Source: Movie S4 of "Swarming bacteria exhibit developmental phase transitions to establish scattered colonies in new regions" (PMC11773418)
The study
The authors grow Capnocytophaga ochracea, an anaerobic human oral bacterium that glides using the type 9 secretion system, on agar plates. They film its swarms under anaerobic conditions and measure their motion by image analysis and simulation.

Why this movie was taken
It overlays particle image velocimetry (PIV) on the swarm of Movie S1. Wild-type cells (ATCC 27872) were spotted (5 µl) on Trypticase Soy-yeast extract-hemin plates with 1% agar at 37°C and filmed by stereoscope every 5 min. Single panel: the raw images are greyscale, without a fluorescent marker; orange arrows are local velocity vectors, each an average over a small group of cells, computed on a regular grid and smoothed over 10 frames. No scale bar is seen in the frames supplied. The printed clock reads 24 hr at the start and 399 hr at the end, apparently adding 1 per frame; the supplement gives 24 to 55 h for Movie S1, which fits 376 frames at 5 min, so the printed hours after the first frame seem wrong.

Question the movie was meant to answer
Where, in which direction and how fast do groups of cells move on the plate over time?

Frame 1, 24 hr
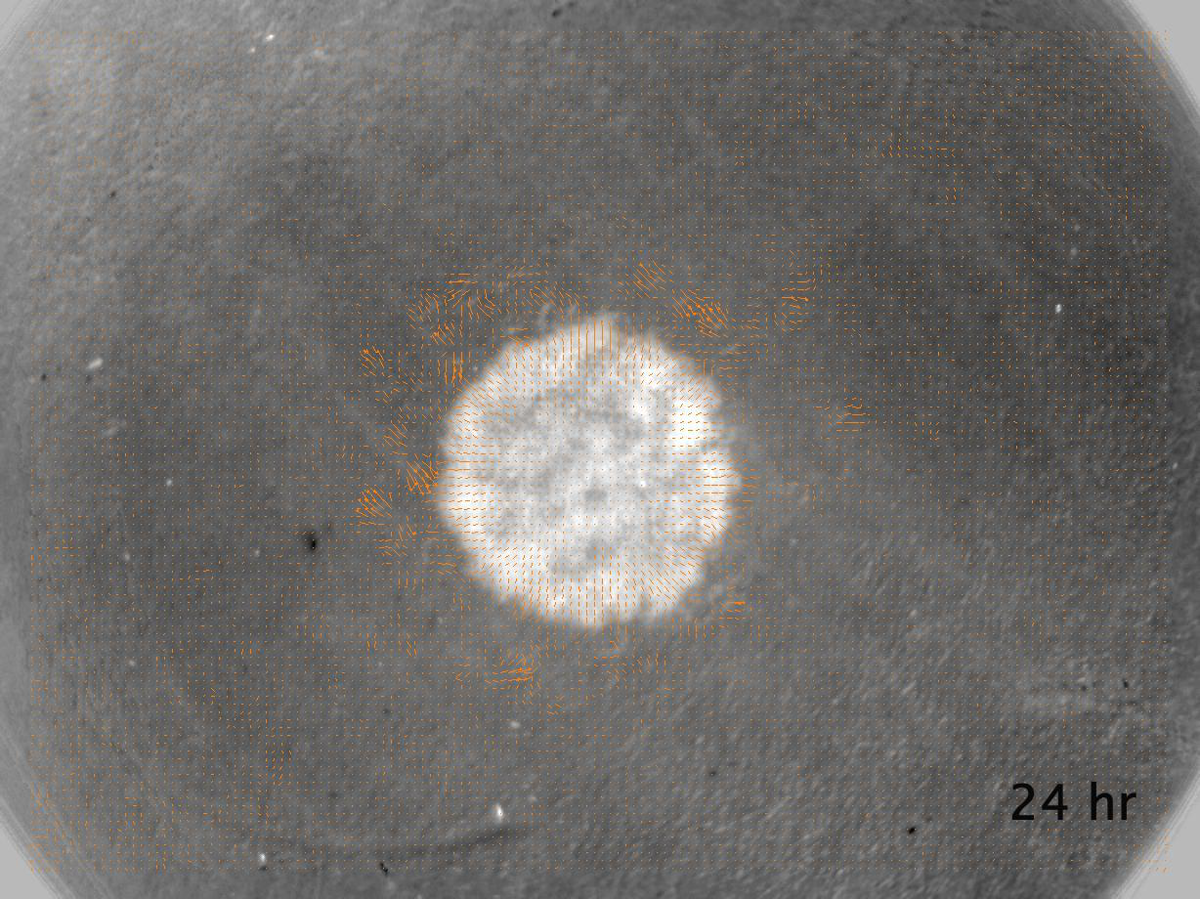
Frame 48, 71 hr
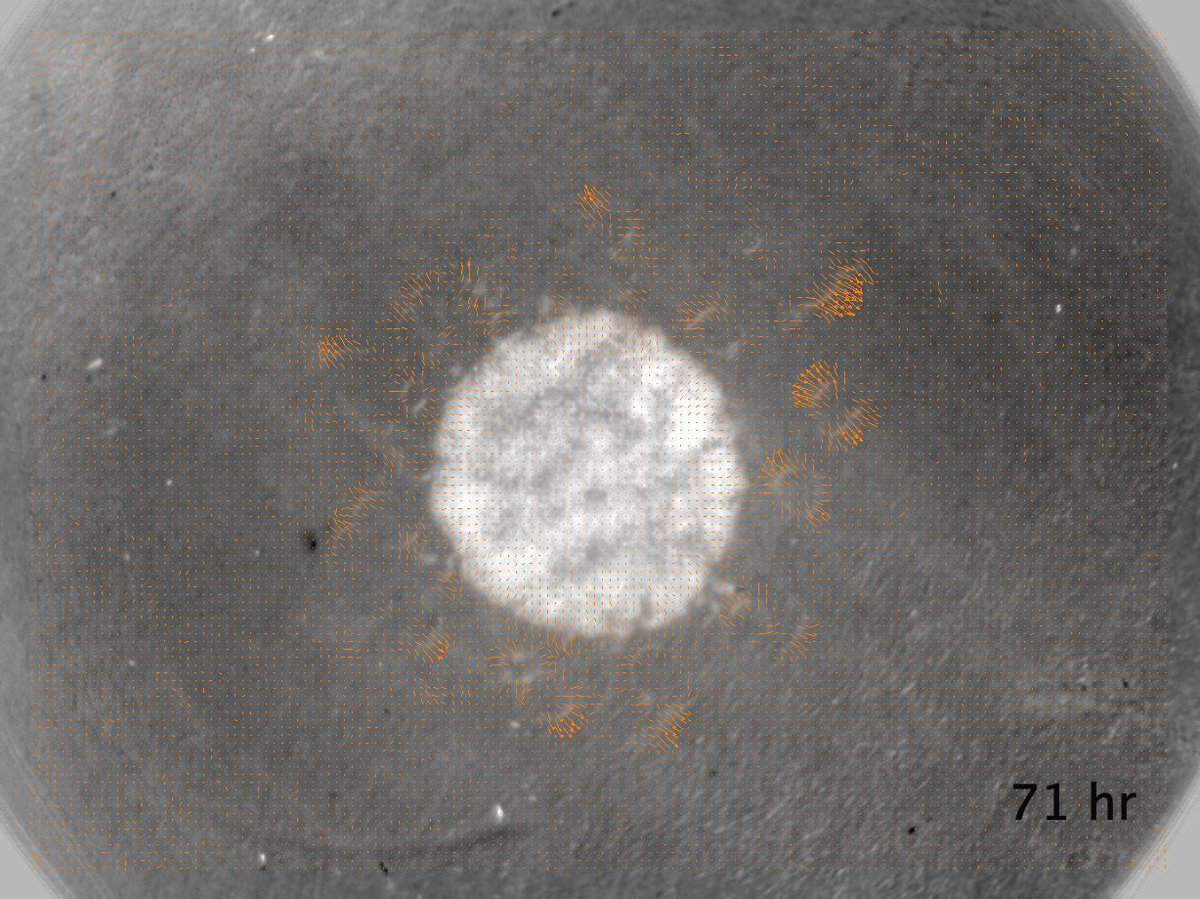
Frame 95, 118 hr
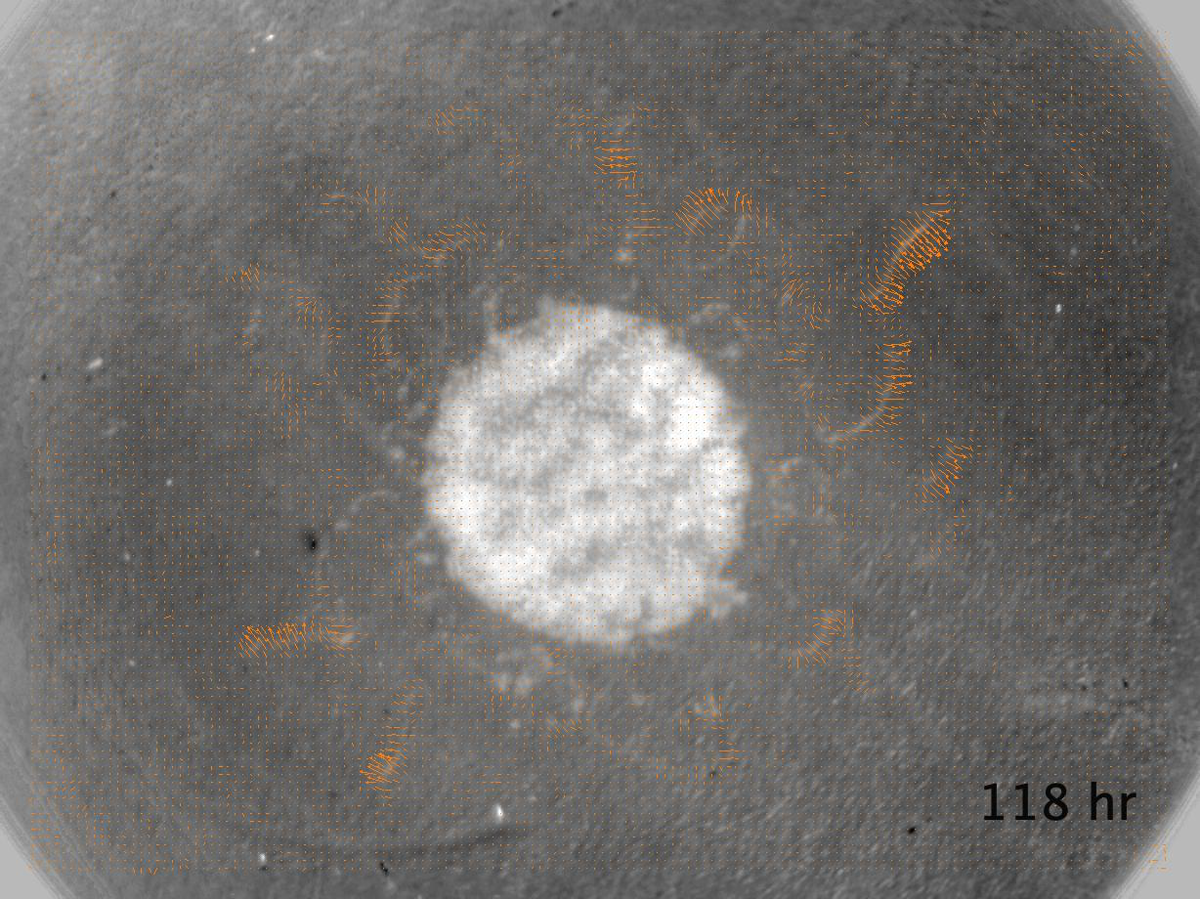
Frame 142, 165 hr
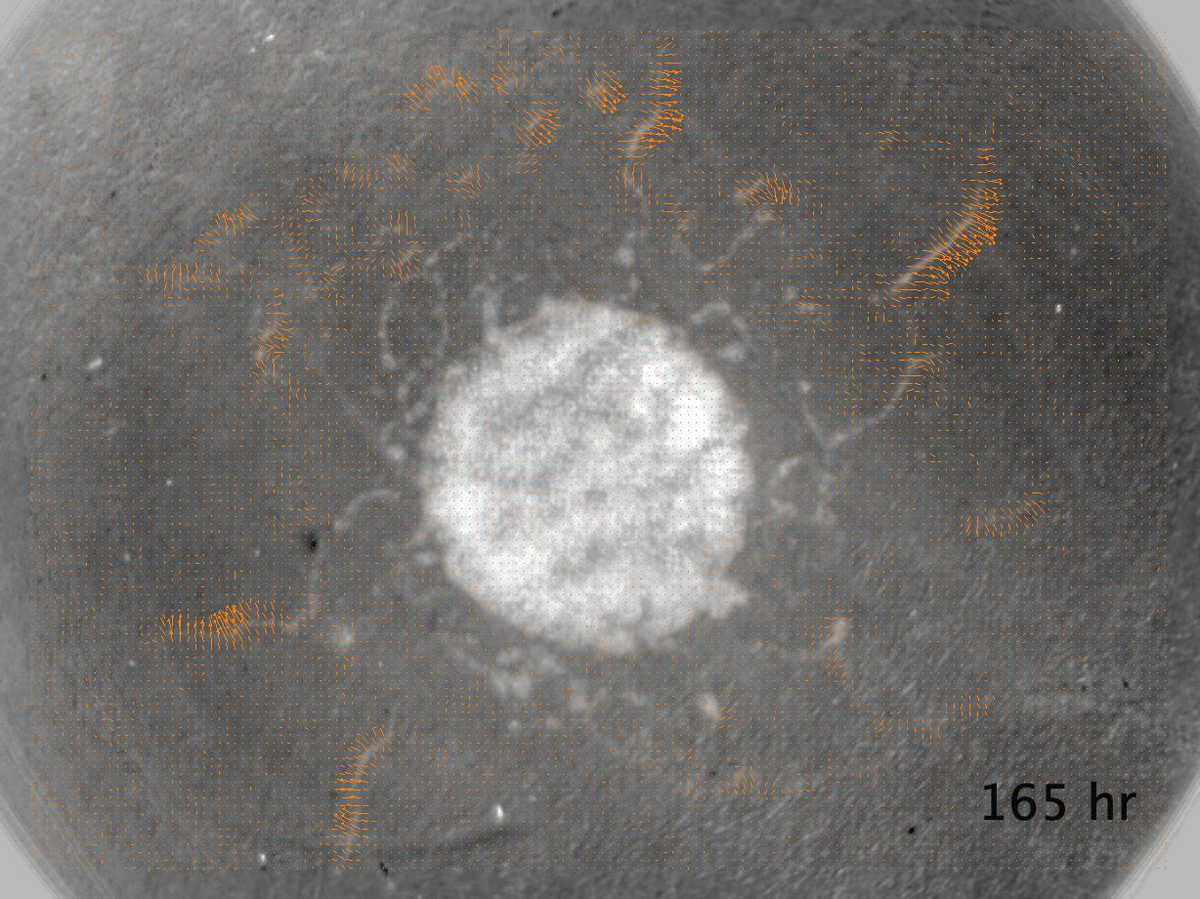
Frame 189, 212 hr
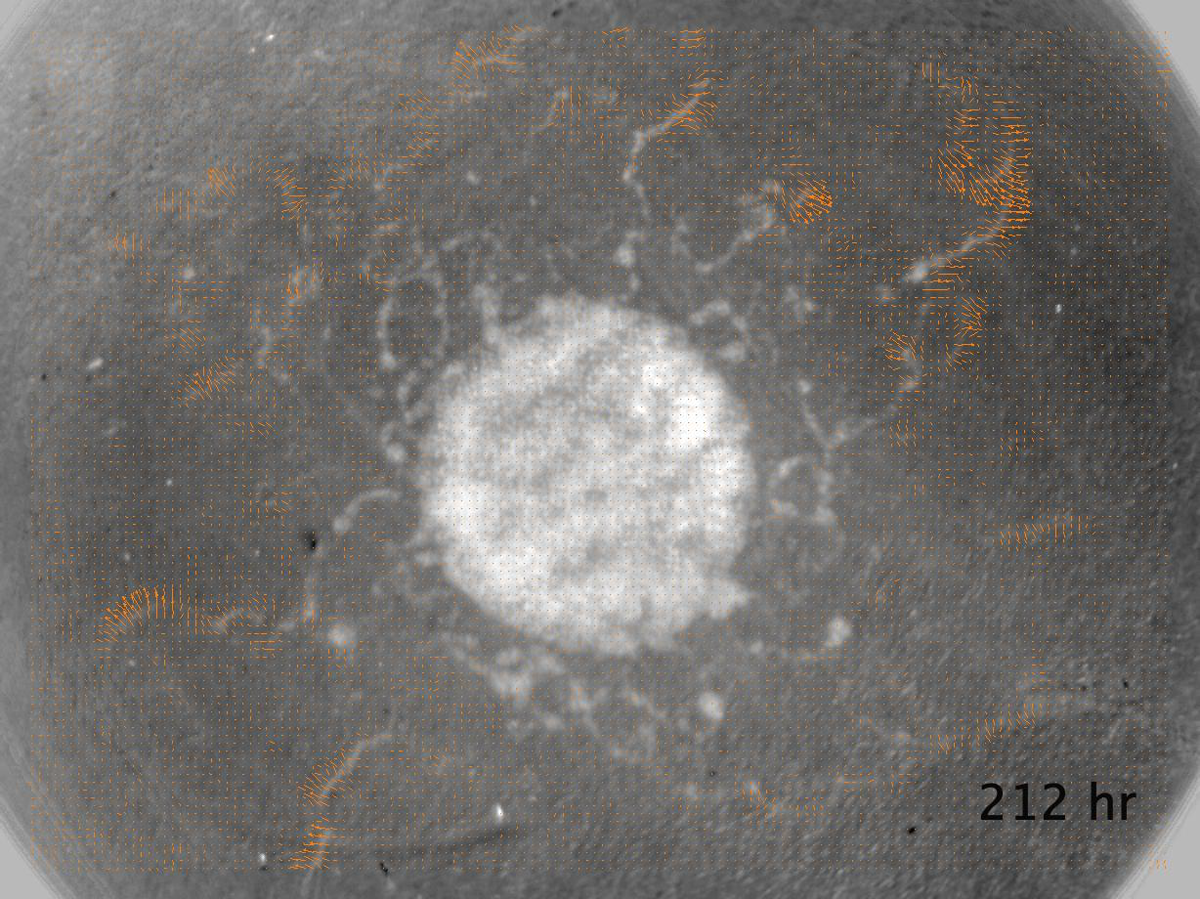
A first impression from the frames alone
Thin lines of rods advance broadside rather than along their length. On these long narrow fronts the vectors lie across the line over most of its length, and the line itself changes position between frames, so broadside motion is real. PIV cannot see motion along a uniform line, so the missing along-line component proves nothing. Gliding rods move along their long axis (established), so a line of rods aligned with the front should not translate sideways simply by gliding. Inference: cells may stand across the line like a raft, or may circulate along a closed band whose path drifts sideways through a turning bias. Alternatively, a fluid meniscus may carry the line. Each option implies a different mechanism of swarming.

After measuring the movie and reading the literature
Thin bacterial fronts really do sweep sideways
On one plate, all four thin bright fronts of gliding mouth bacteria that were measured swept sideways across the agar at about 2-3.5 micrometres a minute and then slowed; the paper already shows this as its 'wave' motion, and how the rods point inside a front cannot be seen.

First, what could not be tested: rod direction, single-cell paths, fluid transport and a non-motile control film. The mechanism is therefore open.

Capnocytophaga ochracea rods glide along their long axis (established). Small groups leave the colony and form thin bright lines. Do these lines move broadside?

They do, in 4 of 4 arms measured on one plate. PIV sees only motion across a uniform line, so I used the raw film. Overlays show the arms displaced sideways while the background stays within half a pixel. Kymographs show a continuous moving ridge. The north-east arm moved about 49 px along its normal over frames 70-170, seven times its width. Speeds of 0.49-0.59 px/frame at frames 100-120 fell to 0.08-0.19 by 180-200. Two other plates show shifted arcs by eye only.

Several measurements limit the claim. The north-east tip also extends along the line at about 1.1 px/frame, faster than the broadside motion, so 'rather than along their length' fails. The lower arc is pinned after frame 100. Little is left behind the north-east arm and arc, but 12-25% of peak brightness remains behind the south-west and left arms. Slowing goes with rising brightness in only 2 of 4 arms, so density need not be what stops them.

The first reader's paradox holds only if rods lie along the line, which nobody can see here: a pixel is about 24 um by my estimate. Rods pointing across the line would remove the paradox, and I give that about 45%. Circulation along the line, mixed directions or a fluid film remain possible. The mutant that does not swarm (text) shows that gliding is needed, not how cells point.

The source paper already reports the motion. Figure 3B shows a line matching this arm with arrows across it, called a wave, and the text describes fast fronts near 32 h. I opened Figures 2-4 and the supplement text; supplementary figure images were not opened. The nearest other paper I opened describes static lines of touching cells at Flavobacterium colony edges.

One caution: quiver movie S10 has its vertical component inverted. Colony-edge arrows point inward at top and bottom but outward at the sides, and the north-east arm seems to flow along its length in 5 of 5 frames, mirroring S4. S4 and Figure 3B agree with the raw film. Whether vorticity or divergence plots are affected is unknown.

Verdict: sideways motion confirmed, already published; mechanism untested.

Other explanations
1. PIV aperture or plotting artefact: rejected for broadside motion, 4 of 4 arms move in raw kymographs. PIV remains blind to flow along a uniform line. 
2. Line only brightens at new sites: under 5%; ridge continuous, old NE and arc sites near background. Left and SW leave 12-25%, so some cells do stay. 
3. Cells moving or circulating along a line whose path drifts sideways: about 30%. Tip extension of about 1.1 px/frame favours some along-line motion or growth; the paper reports rotation in early rings and low vorticity in waves. 
4. Fluid meniscus carrying cells: about 10%. No beads; the paper mentions fluid flow as a possible influence on alignment. 
5. Mixed cell directions with net outward drift: about 15%. 
6. Plate drift: excluded.

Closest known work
PMC11773418 (source; opened, most text read): same plate and arm, same broadside arrows. Left as new: only the raw-film check, the numbers for four arms, and the mirrored S10. 
PMC8269157 (opened by keyword passages), nearest other paper opened: Flavobacterium johnsoniae, another T9SS glider; cells near the colony edge touch head-to-tail and side-to-side, forming thick lines; static images, no moving bands. 
PMC7213982 (abstract only): travelling band with polar order in a Dictyostelium mutant; similar geometry, different organism. 
PMC8481357 (abstract only): motile F. johnsoniae microcolonies; spheres, not thin fronts. 
PMC2268691 (abstract opening only): Paenibacillus vortex; flagellated.

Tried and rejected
Arrest by thickening: speed fell in 4 of 4 arms, but integrated brightness rose alongside it only in the arc (74 to 221) and SW (99 to 171). In NE it stayed near 160-177 while speed fell from 0.59 to 0.14, and jumped to 317 only once nearly stopped. In the left arm it fell from 114 to 103. Dropped as a general statement. 
Flipped arrows in S4: rejected; S10 is the flipped one. 
Frame matching of S4 to S1 by correlation was uninformative. Automatic ridge shifts in S1-S3 gave about equal inward and outward counts with old sites still bright (ratio about 0.97 in S1), swamped by agar texture; it failed on S1 arms that visibly move, so it is neither support nor disproof. First kymograph run ran out of memory. Left-arm angle in S10 unstable, 113-168 deg. Left-arm speed at f85-105 is unreliable because the ridge is barely visible there (peak 2.2).

